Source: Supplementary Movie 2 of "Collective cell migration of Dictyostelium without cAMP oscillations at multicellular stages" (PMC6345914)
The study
The authors image a cAMP sensor in living Dictyostelium discoideum at successive stages of development after starvation, when single cells gather into mounds and then form slugs, and ask how cAMP signalling behaves at each stage and how it relates to collective cell movement.

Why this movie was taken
It covers the mound stages. Cells (apparently wild-type Ax2, untreated) express Flamindo2, a cytosolic sensor whose fluorescence falls when cAMP rises. Left panel, loose mound stage; right panel, tight mound stage of the same developing mound, so the two panels were not filmed at the same moment. In the matching figure the top of the tight mound is on the right side of the image. Epifluorescence, one frame per 20 s for 20 min; clock in min:s. Frames are difference images (subtraction of images 120 s apart) in false colour, so colour shows change in fluorescence, not absolute level; which colours mean a rise in cAMP is not stated. Scale bar 50 µm in the matching figure, probably the same here.

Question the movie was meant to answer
How does cytosolic cAMP change over space and time within the mound at each of these two stages?

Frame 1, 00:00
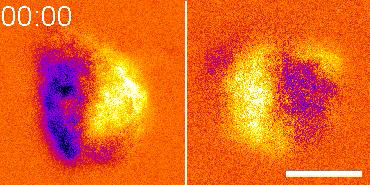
A Dictyostelium mound is a heap of starved amoebae that gathered by relaying cAMP. From other work, extracellular cAMP binds the receptor cAR1, adenylyl cyclase ACA makes more cAMP inside the cell, and some of it is secreted to excite the neighbours. Phosphodiesterases then clear it while the receptors adapt, so each cell fires, rests and fires again, and excitation travels as a wave that cells climb. Here every cell's cytosol reports through Flamindo2, which dims as cAMP rises, and the movie asks whether this relay persists, and in what pattern, as a loose mound tightens.

Cells in the loose mound are already acting as regional groups: over the 120 s compared, one side changed fluorescence in one direction and the opposite side in the other, with a fairly sharp boundary between. Neighbours therefore share a phase while the two sides are out of step, as expected if a wave is partway across. In the tight mound, regions of opposite change alternate between base and top, with weaker contrast, so its cells are not synchronous either. Which sign means rising cAMP is not stated, and one frame cannot show whether waves rotate or run straight. Cell movement could also contribute to the differences.

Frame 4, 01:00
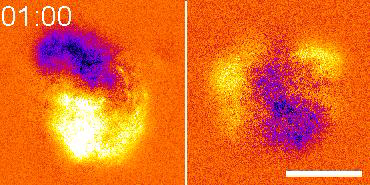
Loose-mound cells are passing their cAMP signal around the heap, most simply as a rotating wave. Both regions of opposite fluorescence change turned clockwise together, roughly a quarter turn in 60 s, so one full circuit would take about 4-5 min if the pace holds. Cells on one flank reversed from one sign of change to the other as the boundary swept through them. The signal covers tens of micrometres at the rim in this minute, faster than amoebae usually crawl, favouring relay between cells over carriage by moving cells. Probably each excited sector triggers rested neighbours ahead while those behind adapt, letting the wave circulate without a pacemaker.

In the tight mound, the bands instead shift from top toward base: the basal band retreats and weakens as the middle region of opposite sign takes its place, at very roughly 15 µm/min. That is slow enough for cell movement to contribute. Meanwhile the patch near the top persists, perhaps the next band.

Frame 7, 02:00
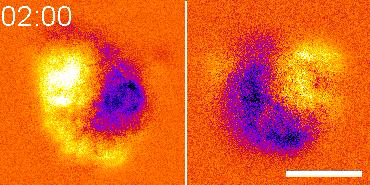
Loose-mound cells keep relaying cAMP around the heap: both regions of opposite fluorescence change turn clockwise by roughly another quarter in this minute. This supports rotation rather than a straight pass and a circuit of about 4 min. If so, the 120 s comparison spans about half a cycle, so it contrasts cells in nearly opposite phases. Both regions trail arcs along the rim, as if outer cells lag inner ones, which fits a spiral wave. Probably its rotating core keeps re-exciting cells as they recover from adaptation.

In the tight mound, the signal travels from top toward base. Cells just basal to the top patch switch to its sign and this new region spreads into the middle, while the opposite band advances basally and replaces the fading basal region. The next band therefore arises beside the patch. The patch itself stays at the apical rim with the same sign, so part of it may reflect cells steadily moving there rather than cAMP. One flank hardly advances, bending the band. At roughly 13 µm/min, cell movement could still contribute, but the orderly succession of opposite changes favours a relayed wave, probably started near the top.

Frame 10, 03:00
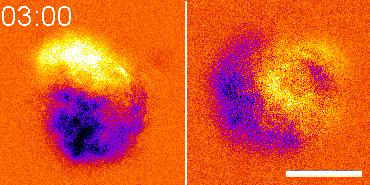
Loose-mound cells keep the rotating relay going: both regions of opposite fluorescence change turn clockwise by about another quarter, roughly three quarters of a circuit since the start, so a period near 4 min holds. The sector now crossing the lower half also broadens and strengthens. Its leading edge covers about 25 µm while a weaker trailing arc lingers on the rim behind it, so more cells share this phase, with outer ones again lagging. Cells along the lower rim reverse sign within about 40 s, probably a rapid switch between cAMP synthesis and clearance.

In the tight mound, cells near the top begin the next phase. A small patch of opposite sign grows inside the region around it, while that region spreads toward the base and pushes the older band ahead at about 15 µm/min. This nested pattern supports waves starting near the top and spreading outward, and makes rotation less likely. Probably some cells there fire repeatedly, like a pacemaker.

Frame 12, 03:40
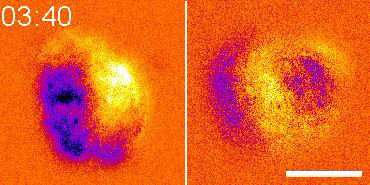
Loose-mound cells sustain the rotating relay: both phase regions turn clockwise by roughly another 60° in 40 s, nearly completing a circuit if the earlier estimates hold, which again fits a period near 4 min. Cells on the upper flank switch sign as the front arrives, while a thin arc of the old phase lingers along the rim, so outer cells still lag. Behind that front, the advancing region splits into a strong leading core and a rear core separated by weaker change. Cells within one sector are therefore not uniform, perhaps because inner cells leave a phase before rim cells, or because they differ in excitability.

In the tight mound, the new phase spreads from near the top: the nested patch grows from about 15-20 to 30 µm across, mainly toward the base at roughly 20 µm/min. The surrounding phase now looks like an almost complete ring, and the basal band thins and leaves one flank. The ring's apical part, however, has not reversed since the start and probably is not part of the wave. The basal spread still supports waves starting near the top. Subtracting images 120 s apart can give one pulse an opposite-sign echo, so the nested patch need not be a second firing.

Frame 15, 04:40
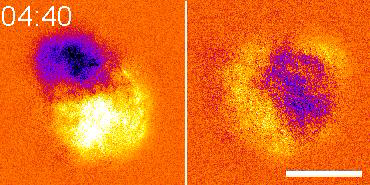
Loose-mound cells are now well into a second circuit of the rotating relay: both phase regions turn clockwise by a quarter turn or slightly more in this minute, so a period near 4 min holds. Their sequence repeats without a pause, as expected of a self-sustaining spiral. As the advancing front crosses the lower half, cells there reverse sign; the old phase lingers as a thinning strip on the outer rim and is gone within about a minute. The opposite phase also strengthened while crossing this half, so the stronger change probably reflects place, perhaps more or thicker layers of cells, rather than phase.

In the tight mound, the patch near the top grows into an oblique band roughly 55-60 µm long, its basal edge advancing about 10-15 µm/min. The surrounding phase reaches the base as the older band fades away. The ring opens at one flank, so spread is outward but uneven. No new patch has appeared near the top.

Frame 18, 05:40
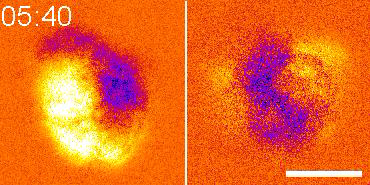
Loose-mound cells keep the spiral relay turning at an unchanged pace: both phase regions move another quarter turn clockwise in this minute, about 1.4 circuits since the start. The region leaving the upper half first stretches along the advancing front, then its core shifts to the next flank, leaving a fading arc of outer cells. That core also weakens, again suggesting that signal strength depends on place. The opposite phase occupies the flank behind it and trails along the lower rim, so the lag of outer cells recurs in both phases.

In the tight mound, a new patch of opposite change emerges near the top inside the band, which bends into a crescent about 75-80 µm long and advances toward the base at roughly 15 µm/min. The older basal band dwindles to a remnant. This is the second nested reversal seen here, about 2 min after the first, supporting repeated signalling from near the top. However, that interval matches the subtraction delay, so an echo of one pulse remains possible.

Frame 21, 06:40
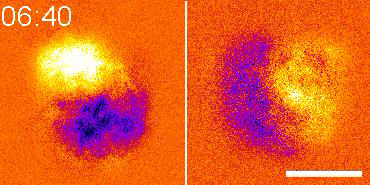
Loose-mound cells carry the spiral relay another quarter turn clockwise, about 1.7 circuits since the start, so the roughly 4 min period holds. The two phases now meet along a nearly straight line across the middle of the mound, which suggests the spiral's core lies near its centre. As the front sweeps the lower half, the lagging cells on the rim lose the old phase within about a minute. The phase region that weakened on the flank strengthens again here, supporting the idea that signal strength depends partly on place.

In the tight mound, the patch that emerged near the top strengthens into an oblique band roughly 65 µm long, strongest toward its basal front. It drives the older crescent toward the base at about 15-20 µm/min, and the last basal remnant disappears. This much growth shows the second reversal near the top launched a travelling band, though an echo of one pulse would travel too. A faint weaker spot inside it might be the next reversal, but is too slight to call.

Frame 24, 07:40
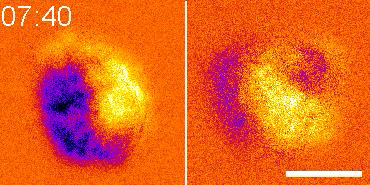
Cells near the top of the tight mound have signalled again. The faint spot I would not call earlier has grown into a patch about 25 µm across, and ahead of it the opposite-phase band broadens and advances toward the base at about 15-20 µm/min, while the older basal crescent thins and weakens. One brief pulse can leave only one opposite-sign echo, so this third reversal probably needs a second pulse, easing my earlier doubt. The last patch of this sign was similar in size near 03:40, suggesting a period of just over 4 min here too. Cells near the top lead and those in the middle follow roughly 85 s later, with no sign of phases circling the leading area. Probably these top cells recover from adaptation and fire repeatedly.

Loose-mound cells carry the spiral relay another quarter turn, now nearly two circuits. The phase advancing up the flank again splits into two cores, as it did one circuit earlier. Since cells near the rim switch some 20-30 s after those nearer the core, the gap probably marks inner cells leaving the phase first.

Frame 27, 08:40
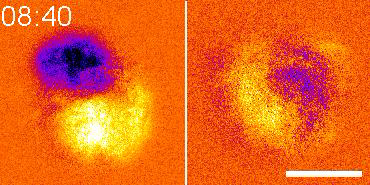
Cells near the top of the tight mound have sent their third reversal outward as a travelling band. The patch grows from about 25 to 55-65 µm long, its basal edge advancing roughly 15 µm/min, while the phase ahead narrows and weakens and the old basal crescent fades. A band of this sign and similar size formed at 04:40, supporting a period a little over 4 min. The faint patch still present at the apical rim has kept its place and sign from the start, so it is not a leftover of the displaced phase. It more likely marks cells steadily accumulating where the top extends. The succession of phases from top to base fits uneven spread from a source near the top rather than rotation.

Loose-mound cells complete about 2.2 circuits in 8 min 40 s, refining the period to roughly 4.0 min. The phase on the flank gathers into one compact, stronger region in the upper half, while its lower core and lagging rim arc vanish within a minute. Thus the split is temporary, as expected if inner and outer cells of one wave switch at different times.

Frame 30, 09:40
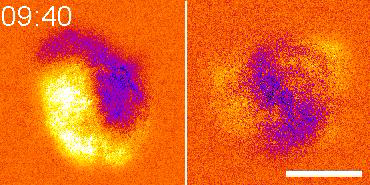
Loose-mound cells carry the spiral relay another quarter turn clockwise, about 2.4 circuits in all, still near 4.0 min each. The phase leaving the upper half weakens as a separate leading core builds on the next flank and takes over, while outer cells behind it keep a fading rim arc. The same handover and weakening occurred one circuit earlier, so they probably reflect local cell number or responsiveness, not a failing relay. Behind it, the opposite phase spreads up the other flank as its own rim tail shrinks.

In the tight mound, the third reversal sweeps on toward the base at roughly 15 µm/min as a bent, oblique band about 70 µm long, leaving only faint remnants of the phase ahead. A weak area is opening behind it near the top, 4 min after a similar reversal at 05:40. It may be the next one, which would fit a rhythm slightly longer than 4 min. The band is slightly S-shaped, probably because the signal runs faster down the lower flank, since the phases near the top do not circle any point.

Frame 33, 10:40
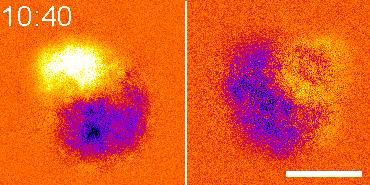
Cells near the top of the tight mound have begun another reversal, confirming the weak area I flagged at 09:40. It has grown into a ring roughly 40 µm across, pushing the older band baseward at about 15 µm/min. That band strengthens into a crescent about 80 µm long and replaces the last basal remnants. Inside the ring sits a faint patch 15-20 µm wide, where a similar spot appeared at 06:40, so it may be the next reversal in a rhythm a little over 4 min. However, a weak arc of the older phase already curled around this area, so the patch could be an enclosed leftover. Despite that curl, the phases near the top do not run around a centre, which favours repeated outward signalling over a rotating source.

Loose-mound cells carry the spiral relay another quarter turn clockwise, about 2.7 circuits in all, returning almost to the 06:40 pattern. The front again strengthens over the lower half, and the rim cells there lose the old phase within a minute, so the relay and its local differences are stable from circuit to circuit.

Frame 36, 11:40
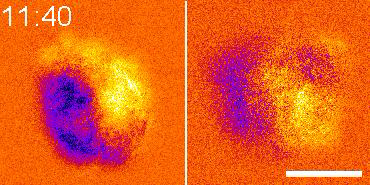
Cells near the top of the tight mound have probably fired again, because the faint enclosed patch has strengthened to about 25-40 µm long instead of fading, so it was more likely a new reversal than a leftover. A patch of this sign appeared there 4 min ago, so the rhythm holds. Ahead of it, the opposite phase spreads baseward at about 10-20 µm/min and takes over one lower flank within 40 s, while the basal band thins and weakens. Its ring has opened on the other flank, so spread is uneven, but the order remains top first, then middle, then base, without circling.

Loose-mound cells carry the spiral relay another quarter turn, about 2.9 circuits. The phase on the flank splits into two cores for the third time, and the gap opens where change was strongest 40 s earlier. These cells therefore respond well and probably leave the phase before the lagging rim cells.

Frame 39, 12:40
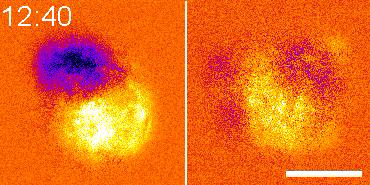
Cells near the top of the tight mound have sent out another travelling band, so the patch at 11:40 was indeed a new reversal. It lengthens from about 25-40 to 50-55 µm, repeating the 08:40 pattern after 4 min. Ahead of it, the opposite phase advances baseward at roughly 12-16 µm/min and cuts the basal band into two faint remnants, one toward each flank. The faint patch at the apical rim still has not reversed and has shifted a few micrometres outward, so it probably marks the top extending as cells move in. Cells just below it swing less than half as strongly as in the first cycle, while those in the middle swing as before. The leading area is thus fading or moving out of focus, although it still launches waves.

Loose-mound cells complete nearly 3.2 circuits, still at about 4.0 min each. The flank's lower core fades within 40 s, inner cells before the rim, while the phase consolidates in the upper half. This order fits the curved arms of one spiral, with rim cells following inner ones.

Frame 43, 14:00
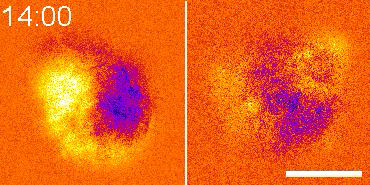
Cells near the top of the tight mound have launched the next wave, and it again spreads outward unevenly. The band I saw leaving at 12:40 lengthens to about 75-80 µm and advances baseward at about 15 µm/min. It sweeps down one flank at roughly twice that speed and strengthens there, while the phase ahead shrinks to faint basal remnants. Behind it, opposite change grows from two small spots into a ring about 40 µm across. The area it encloses shows only weak, patchy change, so it cannot be read as a curled end of the older band. Phases near the top still do not circle a centre, which favours repeated firing there with faster relay down one flank.

Loose-mound cells carry the spiral relay on to about three and a half circuits. The upper core again hands over to the next flank while lagging rim cells keep a fading arc, for the third time at about 4 min intervals, so the relay remains stable.

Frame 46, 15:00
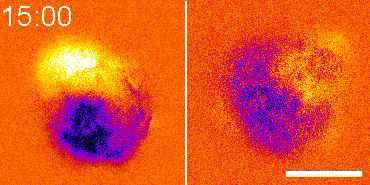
Cells in the tight mound keep relaying the wave started near the top, and the older band strengthens and moves baseward at about 15 µm/min. It becomes a crescent roughly 80 µm long and replaces nearly all the preceding phase at the base, repeating the 10:40 pattern just over 4 min later. Behind it, the ring of opposite change widens to about 43 µm, mainly toward the base. The faint area inside hovers around no net change, so it shows neither a surviving piece of the older band nor a clear new reversal. The ring also thins on one side, next to an arm of the older band. The weak contrast probably reflects the fading signal near the top, while the middle and base still respond strongly.

Loose-mound cells carry the spiral relay another quarter turn clockwise, about three and three quarter circuits in all. The phase strengthens again over the lower half, where rim cells reverse within about 40 s, while a weaker arc trails on the flank behind.

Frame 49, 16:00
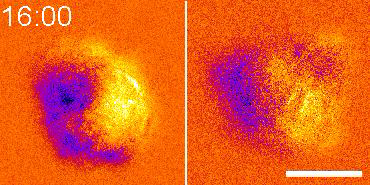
Cells near the top of the tight mound have reversed again. Cells that changed in the opposite direction or not at all a minute ago now form a patch roughly 35 µm long, so this is mostly a fresh reversal rather than a surviving cut-off piece. Ahead of it, the signal again runs faster down the lower flank than toward the base: the ring's phase spreads about 30 µm along that flank in this minute, but only 8-15 µm baseward. It erases the older band's arm there within 40 s, while the rest of that band narrows against the base. The patch faintly adjoins the band's other end along the opposite flank, so the ring is open there. This repeats the 11:40 sequence and fits uneven spread from a repeatedly firing area.

Loose-mound cells carry the spiral relay another quarter turn, about four circuits. The flank phase splits for the fourth time: inner cells between the two cores weaken first, while rim cells keep a thinning tail. This again supports earlier switching inside, not weak responders.

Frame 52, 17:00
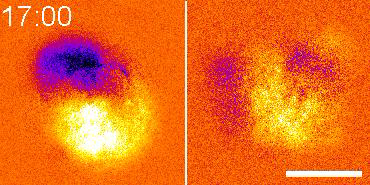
Cells in the tight mound have closed the gap along the opposite flank, so the patch near the top is now separated from the older basal band. The phase between them spreads baseward by about 10 µm on that side and about 20 µm on the lower flank, while the basal band narrows and weakens. The isolated patch strengthens and is about 40-45 µm long, with a faint inward extension toward the centre. Its growing change shows that the new reversal near the top is taking hold, and the extension may be its first step toward the base. The same order of top first and base last has held in every cycle so far, as expected of repeated firing there.

Loose-mound cells complete about 4.2 circuits in 17 min, so the period averages about 4.05 min. As one phase gathers into a compact core in the upper half, the opposite phase takes over the lower half, and both strengthen. The flank's lower core and the lagging rim tail are gone within 40 s. These changes again follow position in the mound. The relay has hardly weakened, although the latest circuits take slightly longer, about 4.2 min.

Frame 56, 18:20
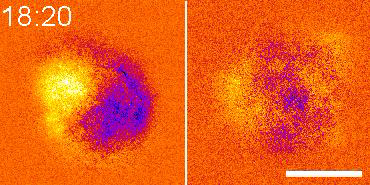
Cells in the tight mound have turned the patch near the top into the next travelling band. The faint inward extension seen at 17:00 lengthens through the centre within about 40 s, then reaches the lower flank, forming a band roughly 75 µm long. It advances about 25-30 µm/min along that path but only about 15 µm/min baseward, driving the preceding phase to the base as the old basal band disappears. A faint opposite area opens behind it near the top, as around 14:00. The band looks as if it pivots, but cells near the top switch first and the centre and lower flank follow at nearly the same time. Faster relay down that flank therefore explains the tilt without a rotating core. The top now gives a weaker signal than the middle.

Loose-mound cells carry the spiral relay almost a third of a turn clockwise, about four and a half circuits in all. The upper core hands over to the next flank for the fourth time, weakening as it goes, while rim cells lag in a fading arc. A narrow line on that rim stays put, so local cell movement may contribute there.

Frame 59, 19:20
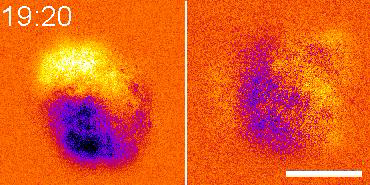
Cells near the top of the tight mound again reverse behind an outgoing wave. Opposite change strengthens into an arc there and leaves a faint patch about 15 µm wide on its apical side. The signal near the top is now so weak, less than half its swing in the first cycle, that this patch cannot be told apart as a cut-off piece or a new reversal. The rest of the band straightens into a crescent roughly 80 µm long and moves baseward at about 15 µm/min, while the phase at the base fades to remnants. The same sequence appeared near 10:40 and 15:00, so the period is about 4.4 min. Waves thus keep reaching the base although the cells that lead them signal more weakly or lie less in focus.

Loose-mound cells carry the spiral relay another quarter turn clockwise, about four and three quarter circuits, at a slightly slower pace of 4.2 min. The phase crossing the lower half strengthens within 40 s, again following place. The rim tail fades, and the narrow line I linked to cell movement fades with it, so lagging cells alone could explain it.

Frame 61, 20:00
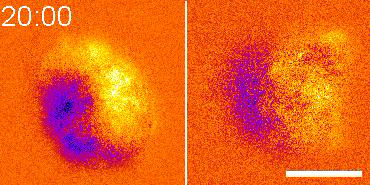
Cells in the tight mound again pass the signal down the lower flank faster than toward the base. Behind the basal crescent, the following phase takes over about 15-20 µm of that flank in 40 s, while the crescent's leading edge gains only about 8 µm and erases the last basal remnants. The small patch near the top has faded to a trace, so no new reversal can be called there. Over all cycles, the middle followed the top by about 100 s and the base followed later still, without circling, which favours repeated firing near the top. In the last cycle the signal at the top is too weak to judge.

Loose-mound cells turn about another 60° clockwise, about 4.9 circuits in 20 min, or 4.1 min each. The flank phase splits for the fifth time as inner cells weaken before the rim. Over these 20 min, cAMP relay therefore persisted at both stages: one broad spiral in the loose mound, and weaker bands travelling from near the top toward the base, about every 4.4 min, in the tight one.

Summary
In Dictyostelium mounds, cAMP outside a cell triggers more synthesis and secretion, while receptor adaptation and phosphodiesterases impose a rest (known from other work), so excitation can circulate. In the loose mound, opposite fluorescence changes occupied opposite sides at 00:00 and turned clockwise throughout, about 4.9 circuits in 20 min, or 4.1 min each. All phases met at one point near the mound's centre, and rim cells switched roughly 20-50 s after cells near that core. This fits one self-sustaining spiral. It hardly weakened, but slowed slightly, from about 4.0 to 4.2 min per circuit.

In the tight mound, weaker bands travelled from near the top toward the base about every 4.4 min, at roughly 15-20 µm/min along most of the mound and 25-30 µm/min or more down one flank. Cells in the middle followed those near the top by about 100 s. The phases did not circle any point near the top until the last cycle, when the signal there was too weak to tell. This favours repeated firing near the top with uneven spread over a rotating core. Near the top the swing fell by more than half over the movie, while the middle kept its strength. A patch at the apical rim never reversed and drifted about 7 µm outward, so it probably marks cells accumulating as the top extends, not a wave.

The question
Cytosolic cAMP very probably oscillates at both stages, about every 4.1 min in the loose mound and 4.4 min in the tight one, but in different patterns. A broad rotating wave crosses the loose mound (00:00, 04:40, 09:40, 15:00, 20:00). Bands running from near the top toward the base cross the tight mound (04:40, 09:40, 15:00, 20:00). In other work, wild-type streaming aggregates oscillate about every 4 min, and in slugs cAMP waves start at the tip and run backward (PMC6478855). The movie answers clearly for pattern and timing, less so for what starts each tight-mound wave. It cannot give absolute cAMP levels, because 120 s differences remove baselines. The sign is not stated here. In the paper's companion stream movie, the light end of the same false-colour scale marks brighter Flamindo2, hence falling cAMP, and the dark end the reverse, which probably holds here too. Cell movement may add to the signal. One mound cannot show how general this is.

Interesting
1. The wave pattern changes completely between stages while the period lengthens by less than a tenth. Timing may be set by recovery from excitation more than by mound shape. Moderate confidence, from one mound. Raw Flamindo2 traces from many mounds, with cAMP clearance slowed, would test this.

2. Cells near the tight mound's top lead every readable wave yet lose more than half of their swing in 20 min. They may be reducing cAMP relay early, or the extending top may be leaving the focal plane. The loss is fairly certain, its cause is not. Three-dimensional imaging with a cAMP-insensitive reference colour would separate these, and filming the transition would show how the spiral gives way to top-to-base waves.

3. Loose-mound rim cells switch later than inner cells on every circuit, splitting the flank phase. They may be less excitable, or simply farther along a curved wave; a lag in all directions around the core favours the curved wave. Single-cell tracking with cell-type markers and local release of caged cAMP would separate these.

